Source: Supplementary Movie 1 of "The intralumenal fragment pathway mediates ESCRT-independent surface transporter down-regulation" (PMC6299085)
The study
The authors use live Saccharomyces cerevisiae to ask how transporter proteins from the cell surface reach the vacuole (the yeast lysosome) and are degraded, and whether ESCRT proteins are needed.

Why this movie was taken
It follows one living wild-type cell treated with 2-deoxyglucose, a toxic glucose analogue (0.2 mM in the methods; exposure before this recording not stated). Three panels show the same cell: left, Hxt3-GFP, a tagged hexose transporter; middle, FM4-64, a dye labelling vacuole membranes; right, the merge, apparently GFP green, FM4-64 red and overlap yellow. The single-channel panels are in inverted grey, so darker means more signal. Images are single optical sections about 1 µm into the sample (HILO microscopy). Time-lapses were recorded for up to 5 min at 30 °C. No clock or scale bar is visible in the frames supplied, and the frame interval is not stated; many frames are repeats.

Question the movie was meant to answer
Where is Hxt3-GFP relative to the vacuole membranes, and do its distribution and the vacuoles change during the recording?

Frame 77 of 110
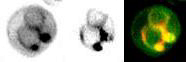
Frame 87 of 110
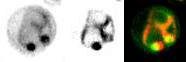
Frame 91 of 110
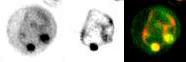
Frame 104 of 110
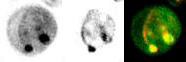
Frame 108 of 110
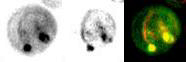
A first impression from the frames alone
Vacuole contact opens on its free side and leaves boundary membrane hinged at the three-way junction. Seen: at 86 a notch and a boundary with Hxt3-GFP separate the lumens. At 87 the outer half of the boundary has lost Hxt3-GFP and the outer wall has straightened. At 91 FM4-64 is also gone there, while a double-labelled tongue projects from the junction with the third lobe, and a remnant is still there at 108. Known: docked vacuoles fuse at the rim of their contact and can release the boundary as a lumenal fragment. Inference: a third compartment may anchor one edge, so the ring is cut on one side only and a flap retracts instead of being released whole. The number of touching vacuoles could then set how much transporter is internalised per fusion.

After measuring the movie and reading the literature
Wall between merging vacuoles vanishes from one side
In this yeast cell the wall between two merging vacuoles disappears first at its outer side while a stub near the other side stays visible for a few seconds; one of the paper's four other movies clearly shows the same, and whether a neighbouring third vacuole holds the stub could not be tested.

Two tests that matter most could not be made: whether the stub is attached in three dimensions, since each movie is one optical section, and whether isolated vacuole pairs behave differently from clusters, since only one cell shows just two vacuoles and its boundary could not be measured cleanly.

Touching yeast vacuoles share a flat double wall. Fusion at its rim is thought to cut the wall free inside the merged vacuole. The first reader saw the wall open on one side and stay hinged where a third lobe touches, and proposed that this lobe anchors it.

The one-sided loss is in the pixels, in one event and three distinct images. Against pre-fusion images and a lumen null, outermost Hxt3-GFP contrast falls from 61 to 13 to 12 (null 45), while nearer the junction, at x=32, it falls only from 116 to 70 to 67. FM4-64 follows at frame 91 and the outer wall straightens. A second, path-based method did not show the gap at 91, only at 94.

Two details fail. GFP does not leave before the dye: a moving body shows that the two channels of frame 87 were taken at different moments. And no tongue can be followed to frame 108, because the remaining signal lies where the third lobe's wall already was.

Among four other movies one repeats clearly: in Movie 2 the right part of the boundary goes and the left part stays, by two measures. Movie 3 is ambiguous and ends in lumenal puncta. Movie 4 shows no clear opening. Movie 5, the only cell with two visible vacuoles, looks one-sided by eye, and one measure agreed, but two others did not and their controls failed. So the pattern stands in 2 of 5 events, and the third-lobe idea is neither supported nor refuted.

The paper shows this event in Fig 2f and calls the end state a new ILF. I found no discussion of one-sided opening in the passages read. Pores at the edge of the contact that expand without releasing a disc are described in mammalian cells by PMC8186482, which also cites a 6.1% minority of live yeast fusions explained by pore expansion. What is left is a small live example of a known kind.

Seen: asymmetric loss in one plane. Inferred: opening from one side. Untested: attachment, anchoring, and any effect on transporter internalisation. A disc tilting out of plane remains a serious alternative. Fast volumetric imaging of pairs and clusters would decide.

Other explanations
1. Complete cutting at the ring, with the disc tilting out of plane or lying against the wall (the authors' ILF reading). For: Fig 2f arrowhead at 1.26; Movie 3 ends in puncta. Against: I tracked no free double-labelled fragment in Movie 1. About 0.4.
2. Third-compartment anchoring (first reader). For: in Movies 1 and 2 the retained end lies beside another lobe or cluster, 2 events with no comparison group. Against: Movie 5, with two vacuoles visible, looks by eye at frames 111-128 as if a line remains on the right. This is weak: column bins fell at left (x=29: 118 at 80 to 11 at 97) and stayed at right (x=41: 67-99 to 128), but the outline was changing. The path trace put the weakness in the second and third fifths, with the left end still 131 at 97 and 80-125 later. A wall-rooted line test found its null as bright as the signal. So Movie 5 neither refutes nor supports anchoring. About 0.1, untested.
3. The late tongue is the third lobe's wall: about 0.75 for frames 94-108, unlikely for 87.
4. Focus change or splice at 84-87: about 0.1 as the whole explanation; Fig 2f times 1.09 and 1.11 fit neighbouring images (inference).
5. GFP leaving before dye: rejected.

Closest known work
Nearest: PMC8186482 (opened). EM in HeLa cells: pores form at the edge of the tethered region, residual tether is often seen on one side, released boundary rings never seen. It cites Mattie et al. 2017: 6.1% of fusions in live wild-type yeast better explained by pore dilation/expansion than by vertex-ring fusion (not itself found or read). Same: edge opening without a released disc. Left as new: only live images of cargo-labelled boundary lost from one side, in 2 of 5 yeast events.
PMC6299085 (opened): the source; same event read as ILF formation.
PMC9584418 (opened): same group's Mup1 and Ste3 videos, read as ILF formation; no flap in the passages read.
PMC11365115 (opened): simulations of pores at the hemifusion-diaphragm rim; theory.
PMC7349313 (opened): review of vertex domains.
PMC4929563 (opened): in vivo vacuole fusion; no opening geometry in the passages read.

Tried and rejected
- My first draft used Movie 5 to argue that no third vacuole is needed. Withdrawn: the path and wall-rooted tests did not reproduce a left-end gap and both had nulls contaminated by the bright rim.
- GFP leaving before dye: rejected by the moving body.
- Tongue length by contiguous pixels: unusable, zero for GFP even in most intact frames.
- Percentile spread in the Movie 5 halves: uninformative, dominated by the rim.
- Movie 3 as a hinge: ambiguous when enlarged.
- Searches for Wang 2002, Mattie 2017 and McNally 2017 did not return them.

